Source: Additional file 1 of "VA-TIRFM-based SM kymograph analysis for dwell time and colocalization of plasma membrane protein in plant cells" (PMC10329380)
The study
The authors develop a single-molecule kymograph method for following plasma membrane proteins in living Arabidopsis cells. They test it on two proteins, AtRGS1 (seven transmembrane helices) and AtREM1.3 (a lipid-raft protein), with and without jasmonate.

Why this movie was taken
It is an example of the raw imaging of AtRGS1. It shows hypocotyl cells of a transgenic Arabidopsis seedling (6 days old in the matching figure) expressing AtRGS1-YFP (green) from its native promoter in the corresponding mutant background. Variable-angle TIRF microscopy lights only a thin layer at the cell surface, so the signal is AtRGS1-YFP at or very near the plasma membrane. Single channel, single panel. The caption does not state the treatment; the text suggests the untreated resting state, but this is not certain. The paper gives series of up to 200 images with 150 ms exposure, up to 30 s; this file has 200 frames. No clock or scale bar is visible in the frames supplied.

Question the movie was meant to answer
How is AtRGS1-YFP distributed at the plasma membrane, and how, if at all, do its particles behave over time?

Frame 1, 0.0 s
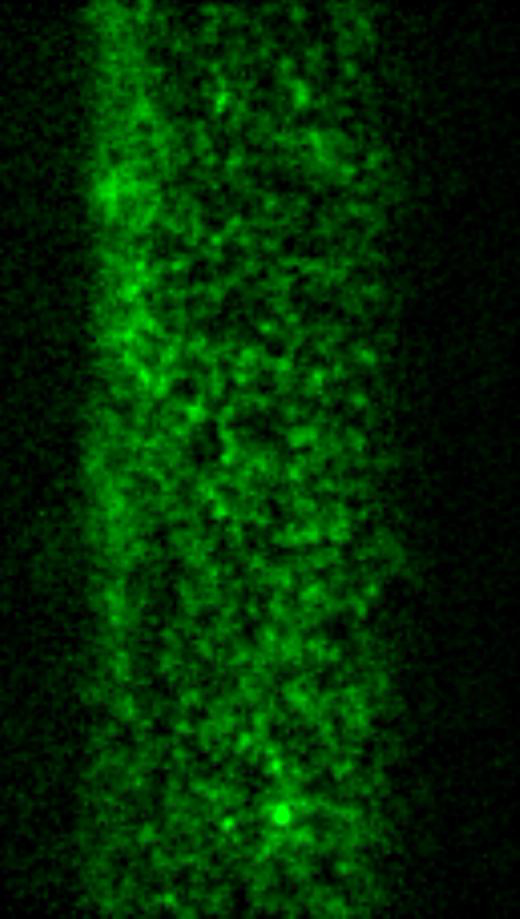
The plasma membrane of an *Arabidopsis* hypocotyl cell carries AtRGS1, a seven-helix protein that restrains G-protein signalling. Work elsewhere shows that the plant Gα subunit, AtGPA1, swaps GDP for GTP spontaneously; AtRGS1, through its cytoplasmic RGS domain, speeds GTP hydrolysis and keeps the G protein mostly off. Stimuli such as glucose drive AtRGS1 into endocytic vesicles, leaving Gα free to signal. How long AtRGS1 stays at the membrane, and in what company, therefore bears on signalling, and the experiment probes this by following individual AtRGS1-YFP particles.

At this moment AtRGS1 is abundant at the surface of what appears to be one elongated cell, spread over its whole exposed face rather than gathered at one site. The distribution is uneven: crowded small foci, some merging into short chains, lie among poorer patches, so AtRGS1 probably sits in clusters or membrane domains, although sparse photons add graininess of their own. A smoother, stronger band follows one long flank, where curving membrane or deeper illumination could add signal without more protein per area. One focus near one end stands out and could be a larger cluster or a vesicle just beneath the membrane. A single frame cannot reveal movement, dwell time or internalization.

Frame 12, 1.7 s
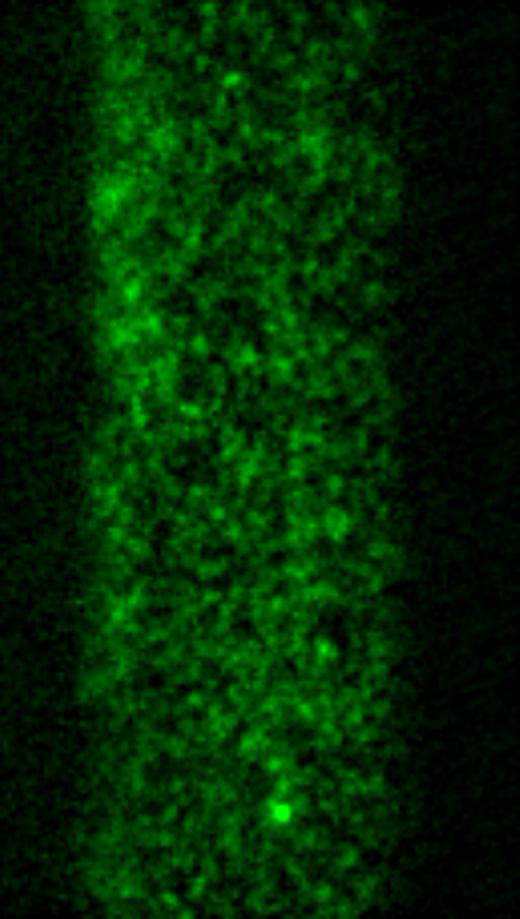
AtRGS1 appears to exist in several dynamic states here: a few foci hold their place, one creeps, and the finer mosaic around them turns over gradually. The brightest focus stays almost fixed throughout, with a weaker companion already present on its mid-cell side. This favours confined clusters, or vesicles or endocytic pits held at the membrane, over a vesicle moving freely. Another focus, toward the opposite end, persists but creeps a short way, as slow lateral movement would produce. A third, between the brightest focus and mid-cell, becomes distinct within about the first 0.3 s and then stays put; AtRGS1 may have gathered there or arrived by vesicle.

The weaker spots are too crowded to follow one by one, but they are not mere photon noise: roughly two-thirds of the fine pattern that repeats over 0.3 s is still there after 1.5 s. Much of the mosaic is therefore AtRGS1 that stays roughly in place for a second or more, remade by diffusion, exchange and YFP blinking. In other work the cell wall constrains plant membrane proteins (PMC6601011), so such persistence is plausible. The flank band stays in place, consistent with membrane geometry. Overall, AtRGS1 remains abundant at the surface, with no clear sign of mass internalization.

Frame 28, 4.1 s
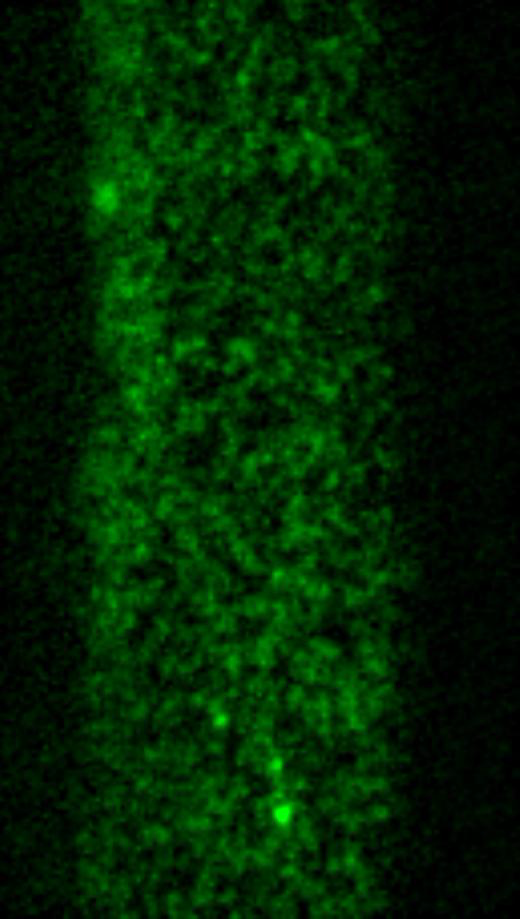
AtRGS1 foci now differ clearly in how long they last at the cell surface, the behaviour that dwell-time analysis measures. The brightest focus stays anchored with its smaller companion still beside it on the mid-cell side, so AtRGS1 may share a confined membrane patch there, or two vesicles may be tethered close together. The creeping focus toward the opposite end stops by about 2.1 s and then holds still, as if AtRGS1 had moved from one confining site to another. The focus that formed early between the pair and mid-cell loses its sharpness after about 2.1 s, leaving a vague patch; its AtRGS1 may have dispersed, been internalized or bleached. Another, nearby, first shows at about 2.3 s and sharpens to a bright focus by 3.6–4.1 s, through local clustering or vesicle delivery.

In mid-cell, a short oblique chain holds from about 2.4 to 3.6 s, supporting real organization in the fine mosaic. Surface signal falls gradually, especially along the flank, where one compact focus now stands out. Such broad fading most likely reflects YFP bleaching, though slight defocus or AtRGS1 loss cannot be excluded.

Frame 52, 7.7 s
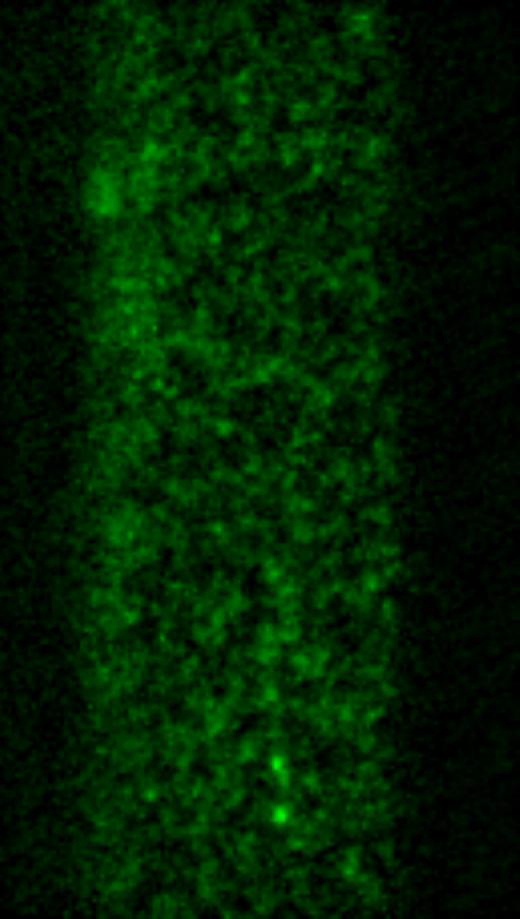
AtRGS1 is showing a range of surface lifetimes: some foci outlast the whole interval, while others last a few seconds. The brightest focus and its companion keep the same spacing and position through 7.7 s, which makes freely diffusing particles unlikely and fits AtRGS1 held in neighbouring confined domains or tethered vesicles. The main focus stands out from its surroundings until about 7.5 s although the surface around it has lost about a third of its signal, so AtRGS1 there may be replenished or better retained; at 7.7 s it only begins to weaken toward its companion.

Toward the opposite end, the focus that had crept and stopped stays put until about 6 s and then fades into the mosaic, after roughly four seconds in one place. The focus that sharpened at 3.6 s likewise persists until about 6.6 s. Brief clustering, a short-lived vesicle contact or endocytosis could each end that way, as could bleaching. Between the pair and mid-cell, a focus returns at about 5.4 s on the spot where the early one faded and lasts to about 7.5 s, so AtRGS1 reuses that site, or its YFP recovered from a dark state. The compact flank focus becomes broader, through dispersal of AtRGS1 or movement out of sharp focus. AtRGS1 still covers the surface, and the slow overall dimming continues without evidence of mass internalization.

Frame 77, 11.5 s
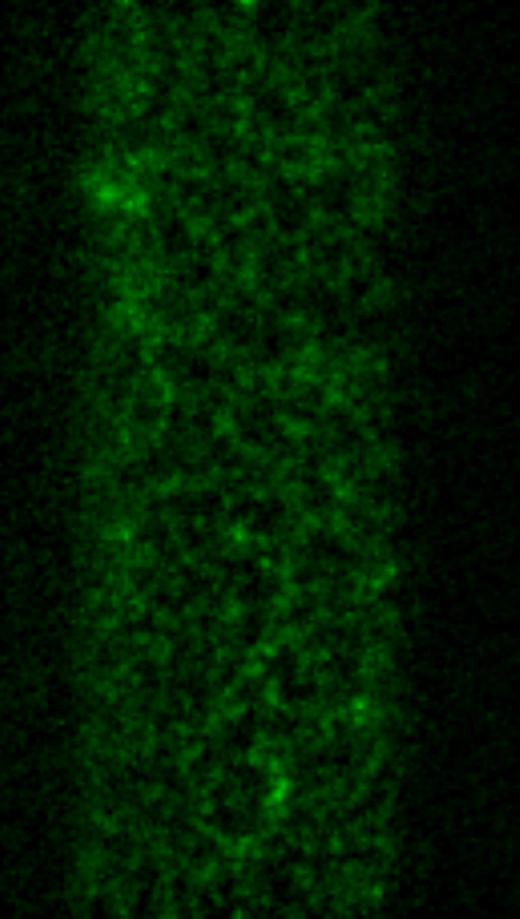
AtRGS1 now leaves a site it had held for about nine seconds and reappears close by, so confinement here is long but not permanent. From about 7.7 to 8.6 s a small bridge of AtRGS1 lies between the pair and seems to shift from the companion toward the main focus. The main focus then loses more than half its strength between 8.4 and 10.3 s, while the surrounding surface dims only about a tenth. Ordinary YFP bleaching at that rate would not empty it so fast; dispersal, internalization or departure of a vesicle fits better. The companion weakens but stays in place. By 10.7 s two small foci lie between the former positions, and by 11.5 s they form one elongated focus, so AtRGS1 could be shifting within one confined patch, or new protein or a vesicle could be arriving.

The flank patch also weakens around 10.0–10.4 s and sharpens again by 10.9 s, so a slight focus change could contribute to both. Between the pair and mid-cell, one site brightens from about 7.8 to 8.7 s, and a second, nearer the pair, holds from about 9.0 to 11.5 s. In mid-cell, one focus appears at 10.3 s and stays nearly in place, suggesting brief confinement. AtRGS1 still covers the surface as overall dimming continues, without clear mass internalization.

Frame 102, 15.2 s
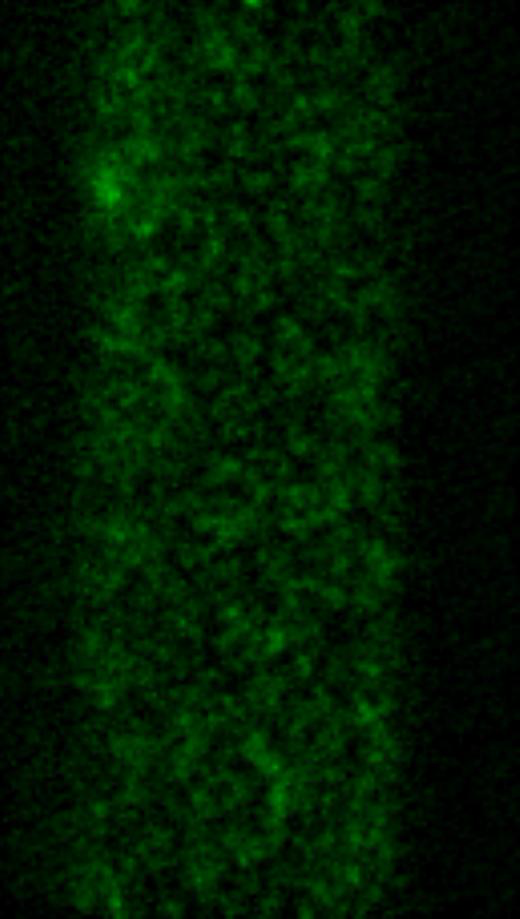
AtRGS1 continues to be held at nearly fixed surface sites whose contents change over seconds. The mid-cell focus already present at 10.3 s shifts slightly sideways around 12 s, remains visible at 13.6 s and only merges into the mosaic by about 15.2 s. A neighbour strengthens at about 12 s and barely moves through 15.2 s. These two outlast most of the surrounding mosaic. Staying near one place and then fading fits confined clusters that disperse, bleach or are internalized; these frames cannot separate those endings.

The long-lived site near one end keeps its elongated focus to about 14.6 s and the companion beside it to about 14.3 s, then both fade in place to a thin smear reaching toward mid-cell. The flank focus instead dims at about 13.7–14.0 s and is compact and bright again by 14.3–14.6 s. Because the two sites diverge, a uniform focus change alone does not explain them; local AtRGS1 exchange, vesicle motion or uneven focus could. A small companion becomes sharp on the mid-cell side of the flank focus at about 13 s and keeps its place through the flank dimming. On the opposite flank, nearer the long-lived site, another AtRGS1 focus is established by 13.7 s. Overall dimming continues, with AtRGS1 still covering the surface.

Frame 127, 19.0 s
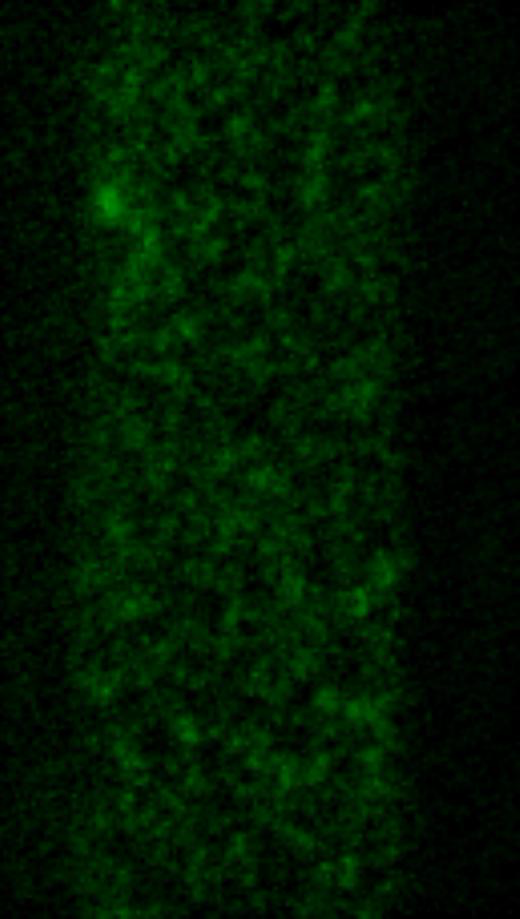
AtRGS1 now occupies two lasting surface foci on opposite flanks while most of its mosaic keeps turning over, again a mix of confinement and shorter residence. The earlier flank focus stays bright, is often elongated or double, and creeps slightly toward mid-cell. Its smaller companion on the mid-cell side is sharp through 17.5 s and diffuse by about 18 s, having crept the same way.

Whole-cell drift is unlikely, because the second focus, on the other flank nearer the long-lived site, holds its place. AtRGS1 already there strengthens to a peak at about 16.4–17.3 s and remains as a broader patch, as local clustering or vesicle delivery could produce. The creeping pair may therefore share a slowly shifting membrane domain or tethered vesicles.

In mid-cell, AtRGS1 returns from about 16.6 to 18.4 s to the spot where an earlier focus had faded by 15.2 s, so that site too is reused or its YFP blinks back on. The long-lived site stays weak until about 18.4 s, when a small focus forms between the two former positions and is still there, fainter, at 19.0 s, through renewed clustering or delivery. Dimming continues, probably mainly through bleaching, with no clear mass internalization.

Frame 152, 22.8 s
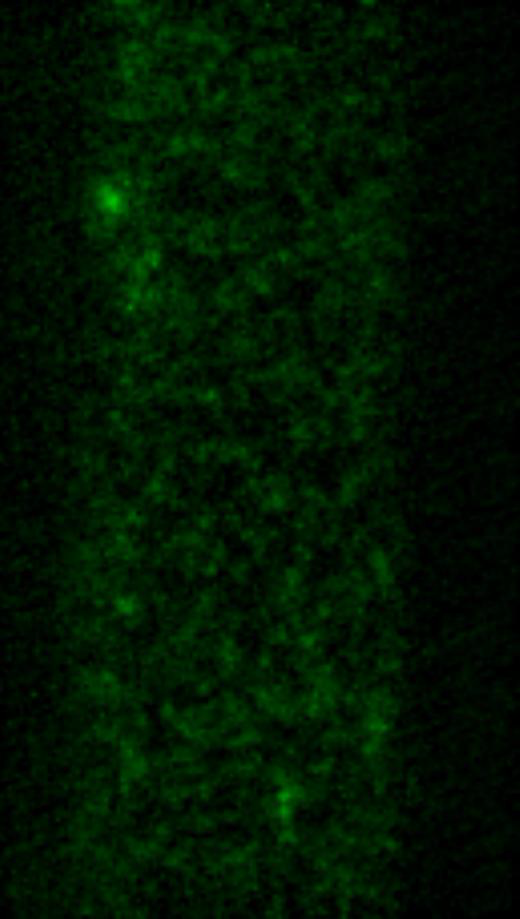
AtRGS1 stays confined at its most durable flank site while other sites fill and empty around it. The bright flank focus holds essentially the same position from 19.0 to 22.8 s, so the earlier creep has paused, as expected of a cluster or vesicle tethered in place. Its companion is lost in the mosaic; small foci on that side by 22.8 s are too brief to tell new clustering from YFP blinking.

Near the end with the former long-lived site, the small focus that formed at 18.4 s persists in the same place with fluctuations. From about 21.7 s further AtRGS1 foci line up beside it, one of them on the spot once held by the brightest focus, and by 22.6 s they join as a short chain. Reuse of a confined domain is plausible, as is vesicle delivery. On the same flank as the durable focus, between mid-cell and this end, another focus becomes compact by 20.4 s and peaks at about 22.0–22.6 s, so local build-up is not confined to one site. The opposite-flank patch shifts slightly toward the nearer cell end around 19.6 s and becomes compact again by 22.3 s. A mid-cell focus reappears at its earlier site from about 20.2 to 21.1 s.

The finer mosaic keeps turning over and dimming, again without clear mass internalization.

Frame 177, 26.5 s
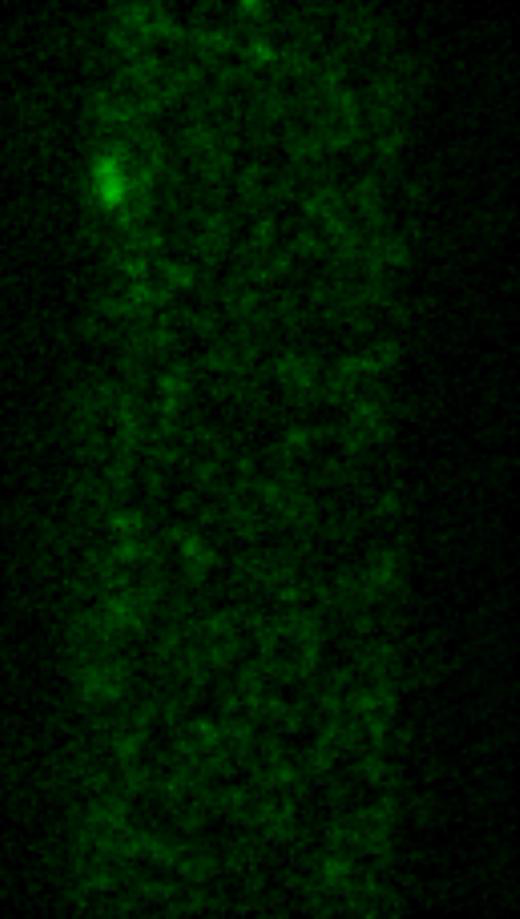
AtRGS1 builds up at its most durable flank site while others empty, so the patches are clearly not simply bleaching together. The flank focus weakens slightly by 24.0 s, then brightens from 24.7 to 25.9 s against the fading surroundings. It begins to stretch along the cell's long axis at about 25.2 s, and by 26.5 s it has extended away from mid-cell, opposite to its earlier creep, into what looks like two touching lobes. AtRGS1 may be joining the cluster, or a second vesicle may be docking beside it or one moving closer to the membrane; YFP blinking or a small focus change could add to the gain.

Near the opposite end, the AtRGS1 chain resolves into separate foci that empty at different times. The outermost goes after about 24.4 s; the one on the former brightest site is strongest at 24.9–25.3 s and lost by 25.8 s; the one nearest mid-cell lasts to about 26.2 s. Staggered losses in place favour separate small confined clusters or vesicles over one cluster breaking up, though bleaching remains possible. The focus lower on the durable flank, toward this end, also disappears between 24.7 and 25.2 s, after about 5 s. In mid-cell a new focus appears at 24.0 s and stays in place, with fluctuations, through 26.5 s. The rest of the surface keeps its faint, changing mosaic.

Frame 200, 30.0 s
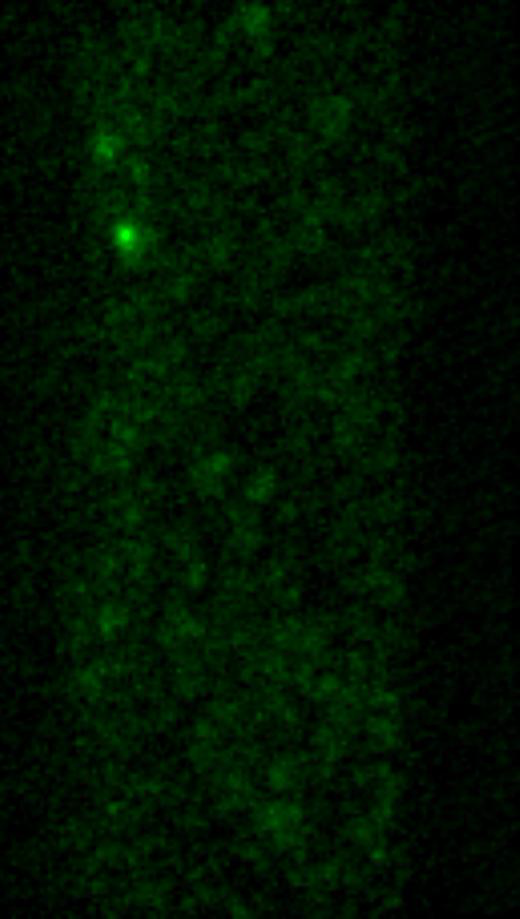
AtRGS1 at the durable flank site proves to be in at least two separable bodies, and one travels. The touching lobes part by 27.1 s and their spacing more than doubles by 30.0 s, to over a quarter of the width of the exposed cell face. The lobe nearer mid-cell glides toward mid-cell in same-direction steps, fastest around 28.4–29.3 s and slowing at the end. The other first shifts the opposite way, then almost stops and dims modestly after 27.7 s. Opposed movement excludes whole-cell drift, and such a persistent course fits vesicles or endosomes just beneath the membrane, perhaps carried along cortical cytoskeleton, better than random diffusion. Two overlapping carriers or one dividing structure could look the same.

This weakens my reading of the site as a confined, tethered cluster. The moving focus becomes compact and about twice as bright despite overall bleaching, probably by coming closer to the membrane or into focus, though it could be gaining protein.

The mid-cell focus that appeared at 24.0 s holds its place until about 28.5 s, a residence of over 4 s. Two weak foci return near the opposite end at about 29.0–29.4 s on sites used before. Elsewhere, AtRGS1 keeps its faint, changing mosaic, without clear mass internalization; other small mid-cell foci at 30.0 s are too brief to interpret.

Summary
AtRGS1 is known from other work to keep the plant G protein mostly off by speeding GTP hydrolysis on Gα (PMC3386157), so its residence at the plasma membrane bears on signalling. Here AtRGS1-YFP covers the exposed face of one hypocotyl cell as a dense, uneven mosaic (0.0 s). The mosaic turns over gradually: about half of the repeatable fine pattern survives some 2.5 s. A few foci last much longer. A bright focus near one end, with a companion from the start, stays anchored for about 9 s, then empties by 10.3 s while its surroundings barely dim; AtRGS1 later gathers again at and around the site (18.4–26.2 s, 29.0 s). Other foci hold position for two to five seconds and vanish. A flank focus, compact by 4.1 s, persists with fluctuations, creeps from about 15 to 19 s, pauses, brightens from 24.7 s, and by 27.1 s parts into two bodies that separate until 30.0 s. This course suggests vesicles or endosomes near the membrane. The mosaic dims to roughly a third, probably mainly through YFP bleaching, without clear mass internalization.

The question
The movie answers partly. Distribution is fairly clear: AtRGS1-YFP is widespread but uneven, in crowded foci within a mosaic (0.0 s), and the mosaic's persistence over a second or more shows it is largely real, though photon noise adds grain. Behaviour is clear for the brightest particles. Some stay confined (0.0–8.4 s), some appear and vanish nearly in place within seconds (2.3–6.6 s, 10.3–15.2 s, 24.0–28.5 s), and one flank structure separates with opposed movement (26.5–30.0 s). The seconds-scale turnover is compatible with a mean dwell time of about 2.06 s reported for AtRGS1 in untreated seedlings, against 1.56 s after jasmonate (PMC6695760), but it mixes movement, exchange and bleaching and is not itself a dwell time. Most weak spots are too crowded to track singly, so no population dwell time, diffusion rate or oligomeric state follows. Disappearance could mean dispersal, internalization or bleaching. The treatment is unstated, so no jasmonate effect can be judged.

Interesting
1. AtRGS1 returns to the same few spots after gaps of seconds: the first bright site near one end (0–9 s, about 22–25.5 s, 29 s), a mid-cell site (10.3–15.2, 16.6–18.4 and 20.2–21.1 s), and one between them (0.3–2.1, 5.4–7.5 s). Few randomly chosen places on this surface show even two such episodes. Lasting membrane domains or docking sites could explain this, and YFP blinking could add to it. Confidence: moderate to high for recurrence, low for cause. Test: co-image clathrin light chain, AtREM1.3 and exocyst markers.

2. The flank bodies move apart in opposite directions. Carriers could be travelling along cortical actin or microtubules, or one compartment dividing. Confidence: high for separation, moderate for vesicles. Test: endosome and cytoskeleton markers, latrunculin B or oryzalin, and several TIRF angles.

3. The flank focus brightens late (24.7–25.9 s), and its mid-cell body roughly doubles in brightness from 27.1 to 30.0 s, while the mosaic fades. It may gain unbleached AtRGS1, or approach the membrane or focal plane. Confidence: high for brightening, low for protein gain. Test: photobleach the focus and follow recovery, with a second membrane marker to control for depth.

